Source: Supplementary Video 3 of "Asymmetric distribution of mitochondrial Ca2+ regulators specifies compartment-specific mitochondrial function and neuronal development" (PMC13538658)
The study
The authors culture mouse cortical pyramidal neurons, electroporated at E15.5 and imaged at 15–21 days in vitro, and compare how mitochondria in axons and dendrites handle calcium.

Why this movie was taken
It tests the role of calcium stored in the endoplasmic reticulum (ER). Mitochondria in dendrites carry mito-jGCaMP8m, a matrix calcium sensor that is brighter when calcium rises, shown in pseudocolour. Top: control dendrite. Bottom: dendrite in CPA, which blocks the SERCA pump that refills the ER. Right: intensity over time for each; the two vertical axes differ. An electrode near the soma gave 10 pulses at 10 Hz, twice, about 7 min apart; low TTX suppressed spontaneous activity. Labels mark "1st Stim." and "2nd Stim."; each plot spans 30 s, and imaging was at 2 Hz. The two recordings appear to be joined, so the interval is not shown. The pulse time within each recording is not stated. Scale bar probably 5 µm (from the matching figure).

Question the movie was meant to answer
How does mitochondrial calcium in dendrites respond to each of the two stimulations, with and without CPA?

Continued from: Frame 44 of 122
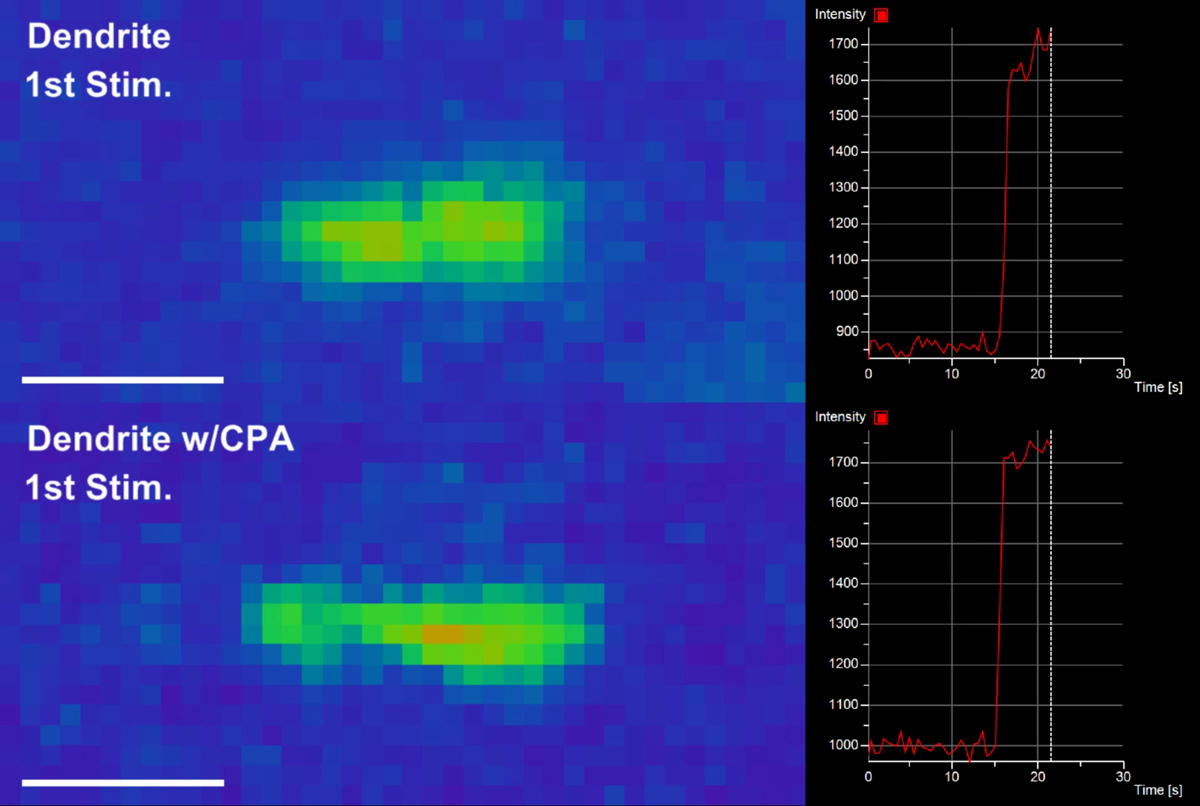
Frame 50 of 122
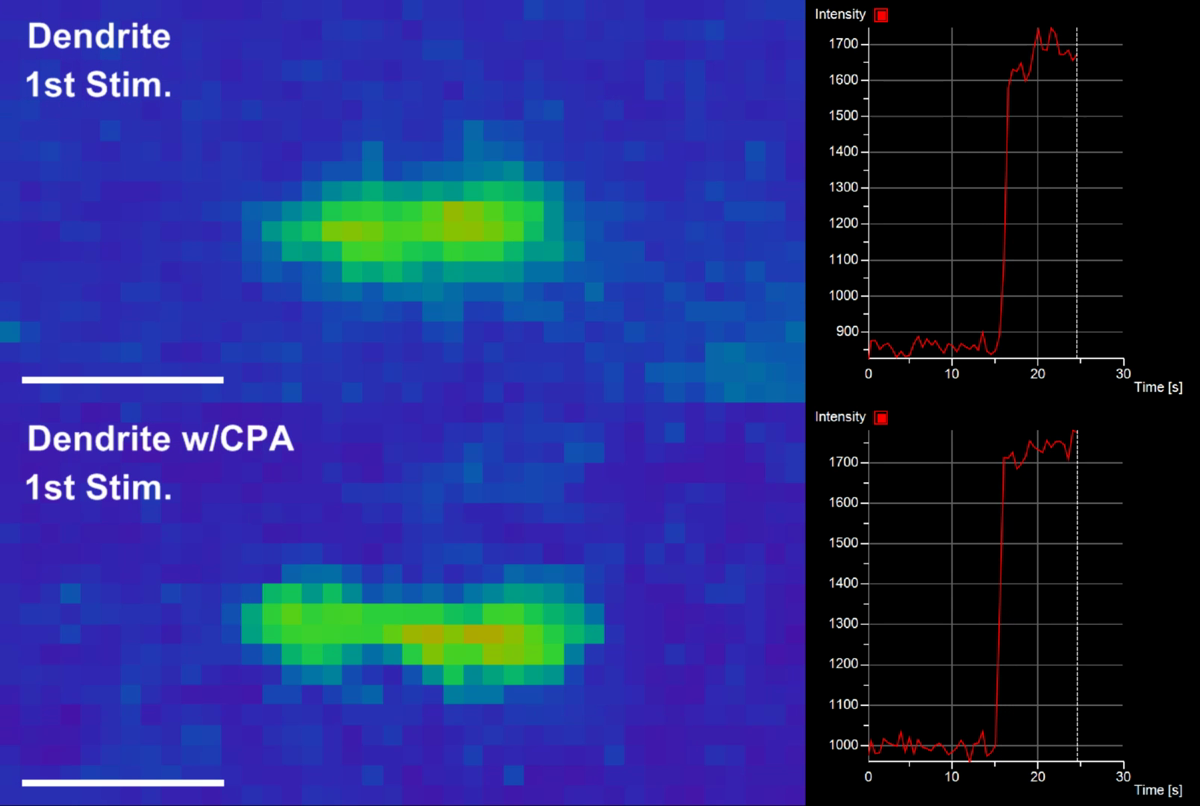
Mitochondria in the control dendrite may be starting to lose calcium, while those under CPA keep their full load about 8 s after the train. Control mito-jGCaMP8m falls from about 1745 to near 1660, staying around 1660–1690 over the last several samples. The CPA signal dips to about 1710, then reaches its highest value yet, near 1780, but that last rise rests on one or two samples.

The control loss could mean that export now slightly outruns residual entry. It is only about a tenth of the gain, so noise remains possible, but the row stays as narrow as at its high, so it has not simply blurred again.

Under CPA, the weaker segment looks somewhat fuller, though it flickers. Lost SERCA clearance could prolong cytosolic calcium and feed MCU, but sensor saturation could also hide export. Both dendrites now sit roughly 780–800 above rest, so SERCA block has neither reduced nor shortened this first load here.

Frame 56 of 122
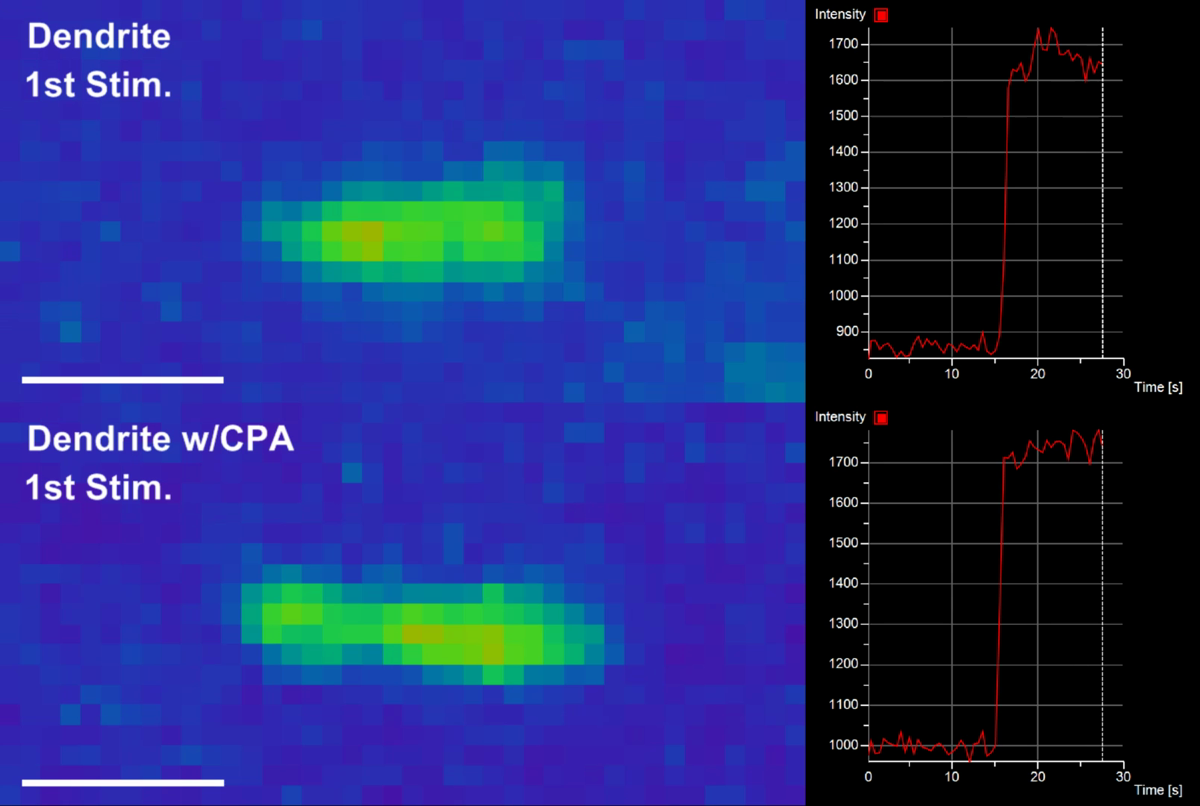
Mitochondria in the control dendrite have probably begun slow calcium export, while those under CPA remain loaded about 11 s after the train. Control mito-jGCaMP8m drifts from about 1660–1690 to roughly 1600–1660. Each swing is small, but the run of lower samples since the high near 1745 strengthens the tentative loss I noted at frame 50. It has given up only about 100 of an 870-unit gain in 6 s, so export probably outruns residual uptake by little. The flat pre-stimulus baseline makes strong bleaching less likely, and the row's width barely changes, which makes focus drift less likely too.

Under CPA, the signal dips to about 1700 and recovers towards 1780, with no lasting trend. Without SERCA clearance, cytosolic calcium may stay raised and keep feeding MCU, but sensor saturation or ordinary cell-to-cell variation could give the same hold. Both rows stay loaded along their length, and neither empties from one end.

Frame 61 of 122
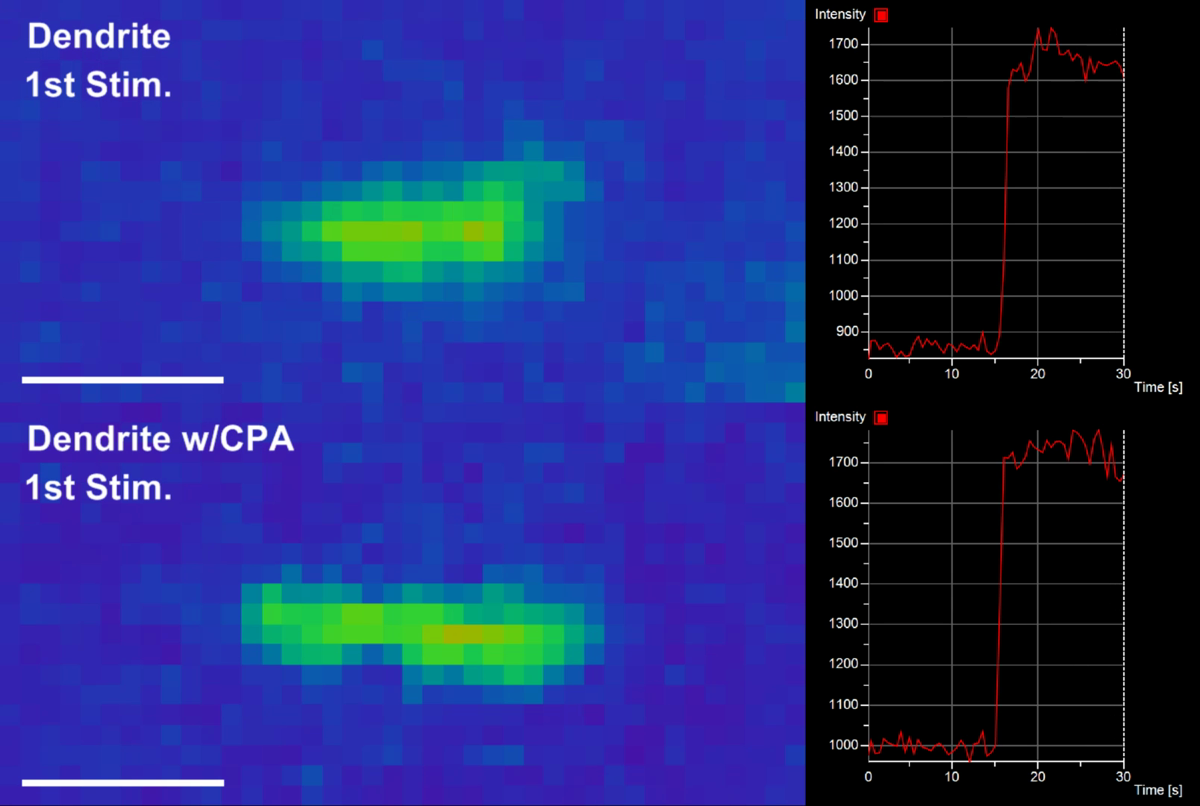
Mitochondria in both dendrites end the first recording still holding most of their calcium, about 13–14 s after the train, and those under CPA may now be starting to export it. CPA-side mito-jGCaMP8m falls from near 1780 to about 1660, rebounds to roughly 1745, then drops to about 1655. Those last samples are its lowest since the jump, but the swings are large, so noise or focus drift remains possible. Control mitochondria hold at about 1640–1655 and end near 1620, so their earlier loss has slowed or nearly stopped.

Each dendrite keeps roughly 85% of its peak gain, which weakens my suggestion at frame 56 that lost SERCA clearance prolongs the load. In both, export probably only slightly outruns residual entry and release from matrix buffers. Recovery to rest lies beyond this recording; the baseline before the second train should show whether these mitochondria emptied over the roughly 7 min gap.

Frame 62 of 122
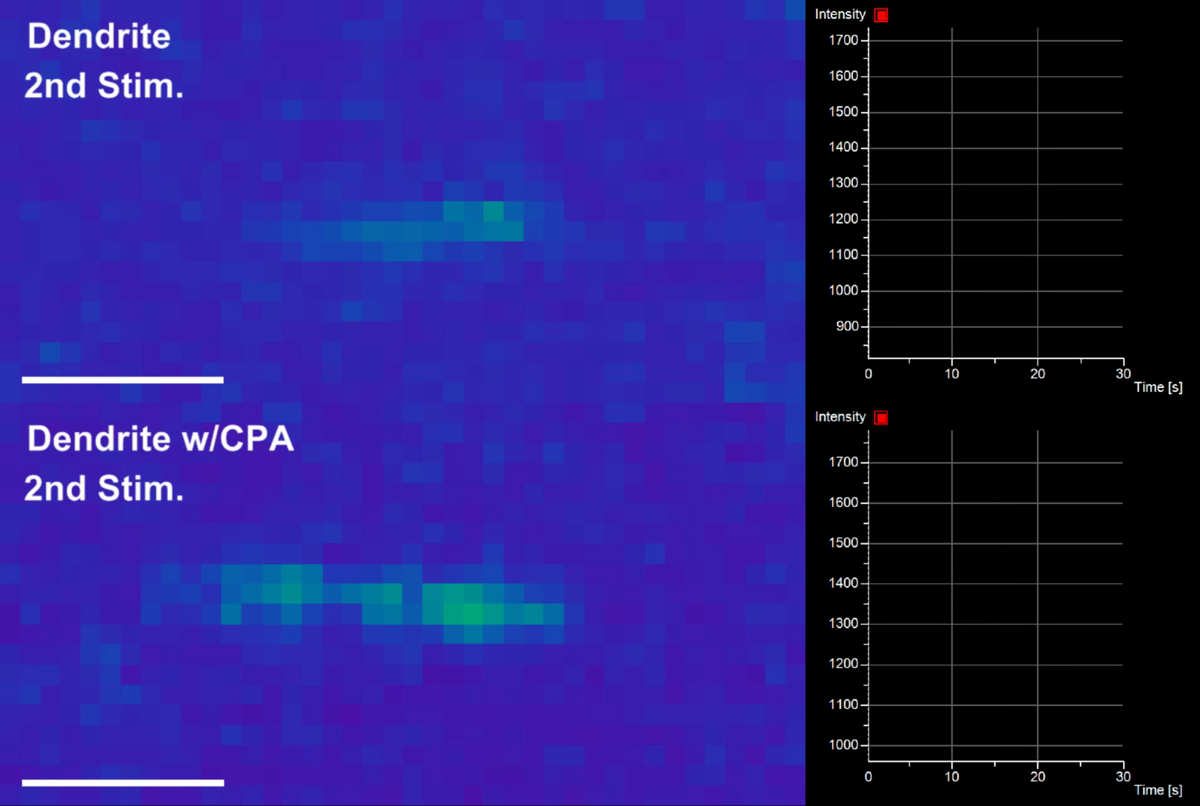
Mitochondria in both dendrites have exported most of their calcium load during the unshown gap of about 7 min, and now start the second trial at or near rest. The control row, strongly loaded at the end of the first recording, is now a faint strip of mito-jGCaMP8m about 5–6 µm long. The CPA row has also dimmed greatly. The slow loss seen earlier was therefore reversible, and active SERCA is not needed to empty the matrix over minutes. Which transporter does that work is not shown; this study reports that dendritic release is unaffected by NCLX knockdown, and TMEM65 is another candidate, since mouse brain mitochondria lacking it lose sodium-dependent calcium release (PMC13254257).

Several separate segments stay visible along about 8–9 µm of the CPA row, a little more than at the first baseline. Both rows are narrower than before, so sharper focus is the simplest reason, though a local residue of matrix calcium is possible. Neither plot has restarted.

Across the gap, control ER had time to refill, while ER under CPA should have stayed depleted. The second train therefore tests store dependence more directly than the first.

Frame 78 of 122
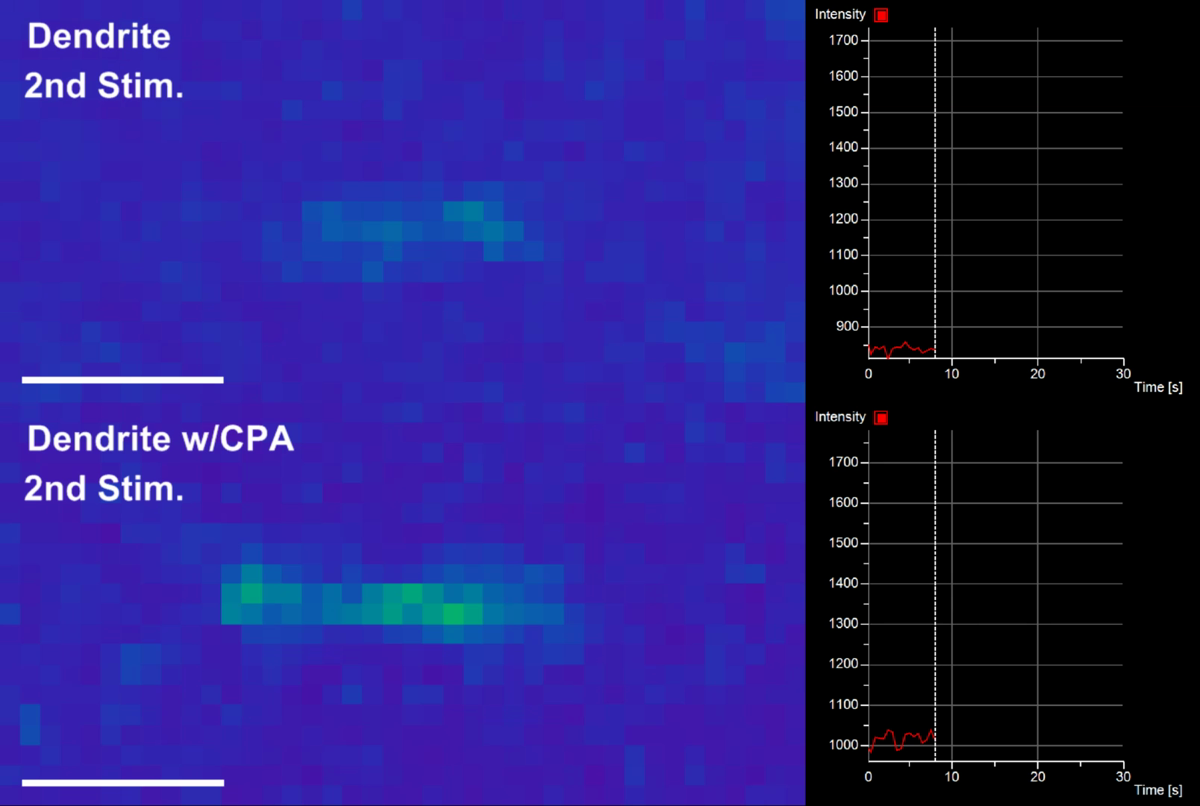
Mitochondria in both dendrites sit at stable rest for the first 8 s of the second trial, with matrix calcium back to its level before the first train. Mito-jGCaMP8m wavers around 815–860 in the control and 985–1040 with CPA, matching or falling slightly below the first baseline in the control and overlapping it under CPA. Recovery over the gap was therefore essentially complete, not just "most" of the load as I wrote at frame 62, so matrix export ultimately kept up even with SERCA blocked.

The longer row under CPA persists from sample to sample, so one noisy frame does not explain it. It has shifted about half a micrometre sideways and narrowed, and the control row has narrowed from about 2.2 to 1.4 µm, so both dendrites are in sharper focus than before. That explains the clearer row better than a calcium residue, though a small local one remains possible.

Neither trace climbs, which again argues against ongoing ER leak loading these mitochondria. Each dendrite can now be compared with its own first response from a similar resting signal, although small differences in size between trials could come from focus.

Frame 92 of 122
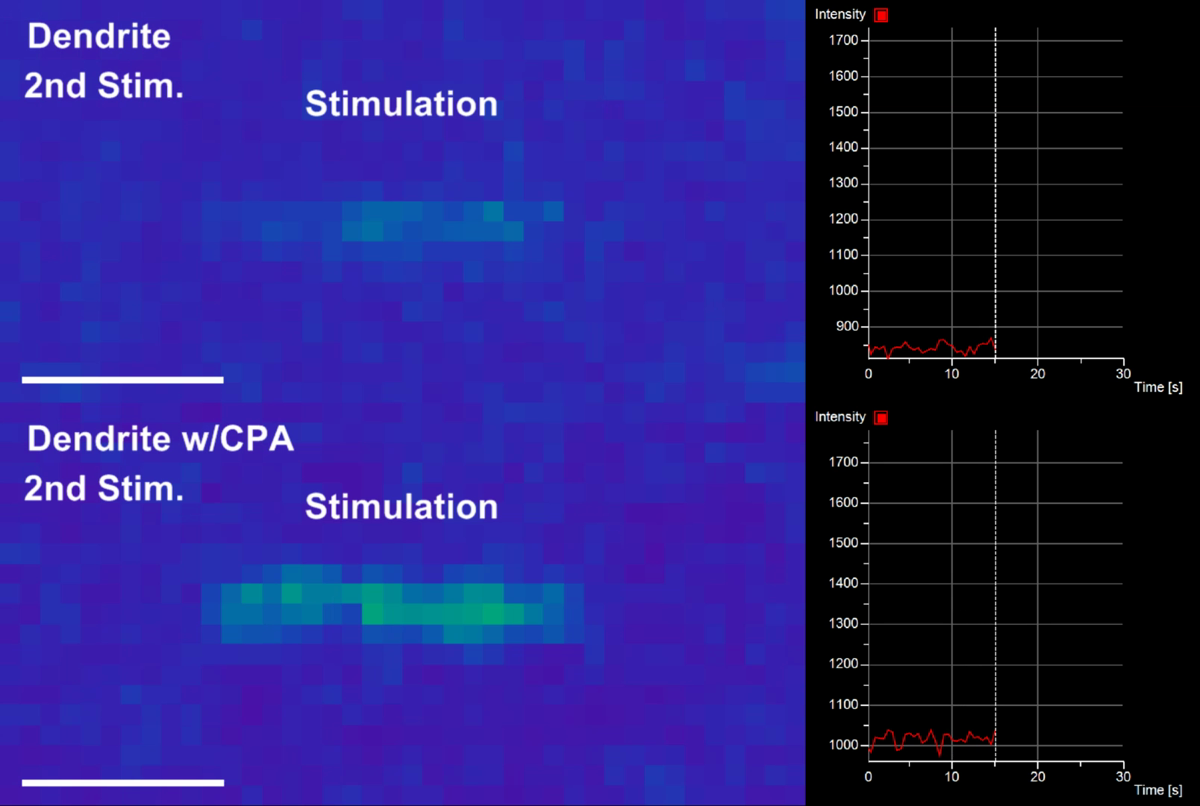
Mitochondria in both dendrites stay at rest up to the moment the second train is marked, with no resolved calcium uptake at this first labelled sample. Control mito-jGCaMP8m remains around 815–870, and the CPA signal around 975–1040, including one brief dip near 8.5 s. The CPA trace ends at the upper edge of that range and the control at mid-range, so neither end counts as a response.

This silence is not yet a sign that a depleted store has weakened uptake. In the first trial the matrix was also flat until about 15 s, and the CPA dendrite rose only in the next half-second sample. At this point few of the ten spikes may have arrived, and MCU needs local calcium to build up before net influx shows.

Fifteen seconds without a climb under CPA also means that any remaining ER leak, or lost SERCA clearance, is not noticeably loading these mitochondria between spikes.

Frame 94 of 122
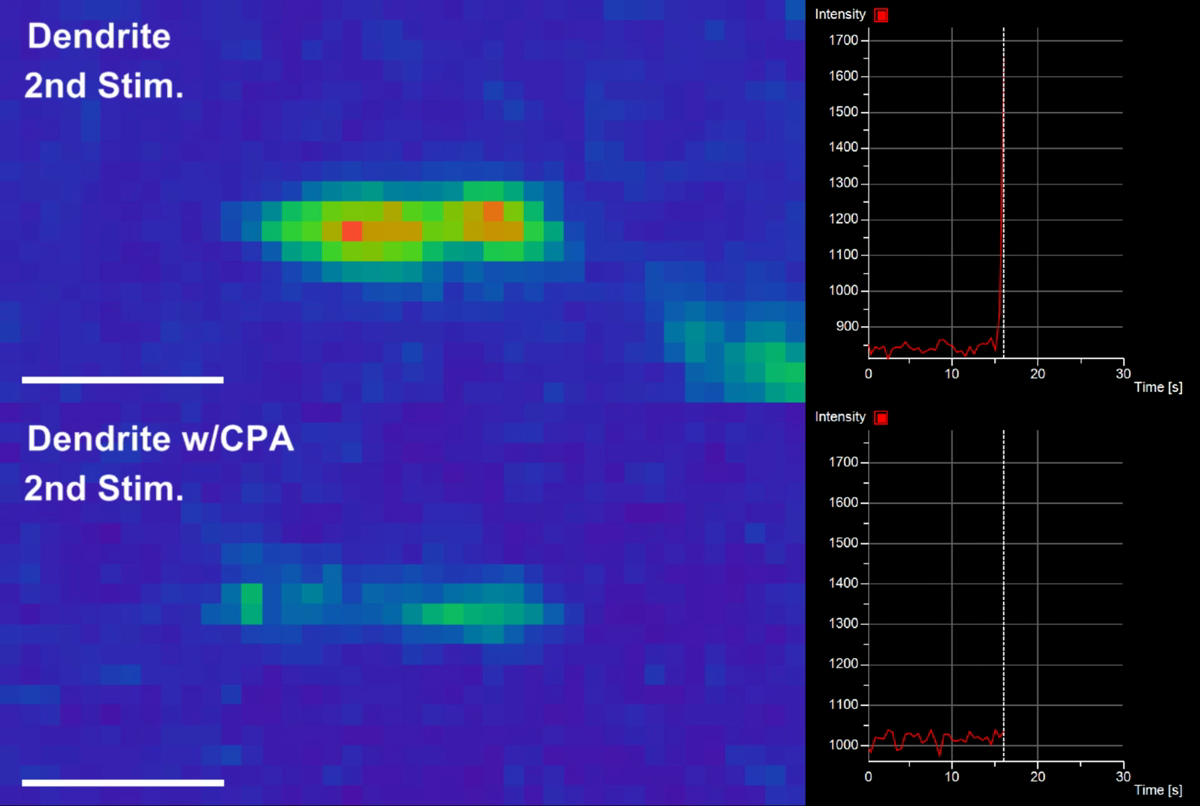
Mitochondria in the control dendrite are loading calcium strongly for a second time, while those under CPA show no resolved uptake. Control mito-jGCaMP8m edges from about 840 to 930 in the first half second, then jumps to roughly 1650 in the next, with the same two segments brightest. Another patch in the control field, probably a neighbouring mitochondrion, brightens at the same sample; it also rose, more faintly, after the first train, so the whole control field responds twice. The CPA signal stays around 1000–1040; its spots change between samples, but the mean does not.

By this time in the first trial, about 16 s, the CPA row had already reached about 1700. A brief delay remains possible. If the silence holds, one explanation is that the first response drew on leftover ER calcium that could not be restored without SERCA, leaving spike-driven entry alone too weak near MCU. I had taken the first uptake as evidence against a need for SERCA; it may instead have used a store not yet empty. Failed spiking, channel inactivation or lost mitochondrial membrane potential could also silence this dendrite.

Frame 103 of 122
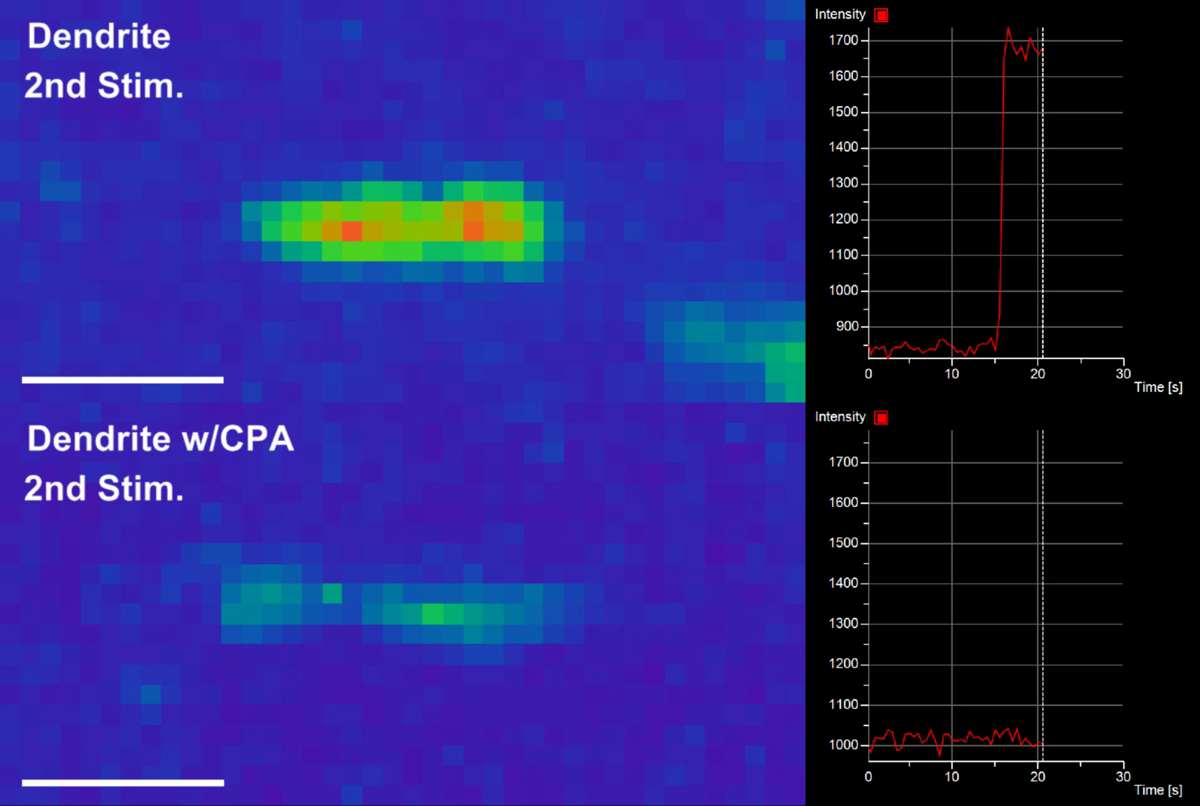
Mitochondria in the CPA dendrite have failed to take up resolvable calcium from the second train, while those in the control have loaded fully and are holding it. Four seconds after the train should have ended, CPA-side mito-jGCaMP8m still wavers around 1000–1040 and ends near 1000; its mean has moved by less than 10 units, under 2% of its first gain. The brief delay I allowed for at frame 94 is therefore ruled out, since the first response was near its top within about 1 s. The unchanged resting signal also argues against a preloaded matrix or lost sensor.

Control mitochondria peak near 1735, then hold around 1650–1710. They match their first gain of roughly 870, so one train does not by itself exhaust uptake. The row is in steady, sharper focus this time, which probably explains why no late climb follows.

The simplest reading is that uptake needs ER release, and that the first train under CPA used a remnant SERCA could not replace. In this study's companion movies a second CPA dendrite also fails at its second train, whereas an axon under CPA responds both times, so CPA does not simply block stimulation in every neuron. Without a cytosolic calcium or voltage readout, failed spiking, reduced channel entry or mitochondrial depolarisation remain possible in this cell.

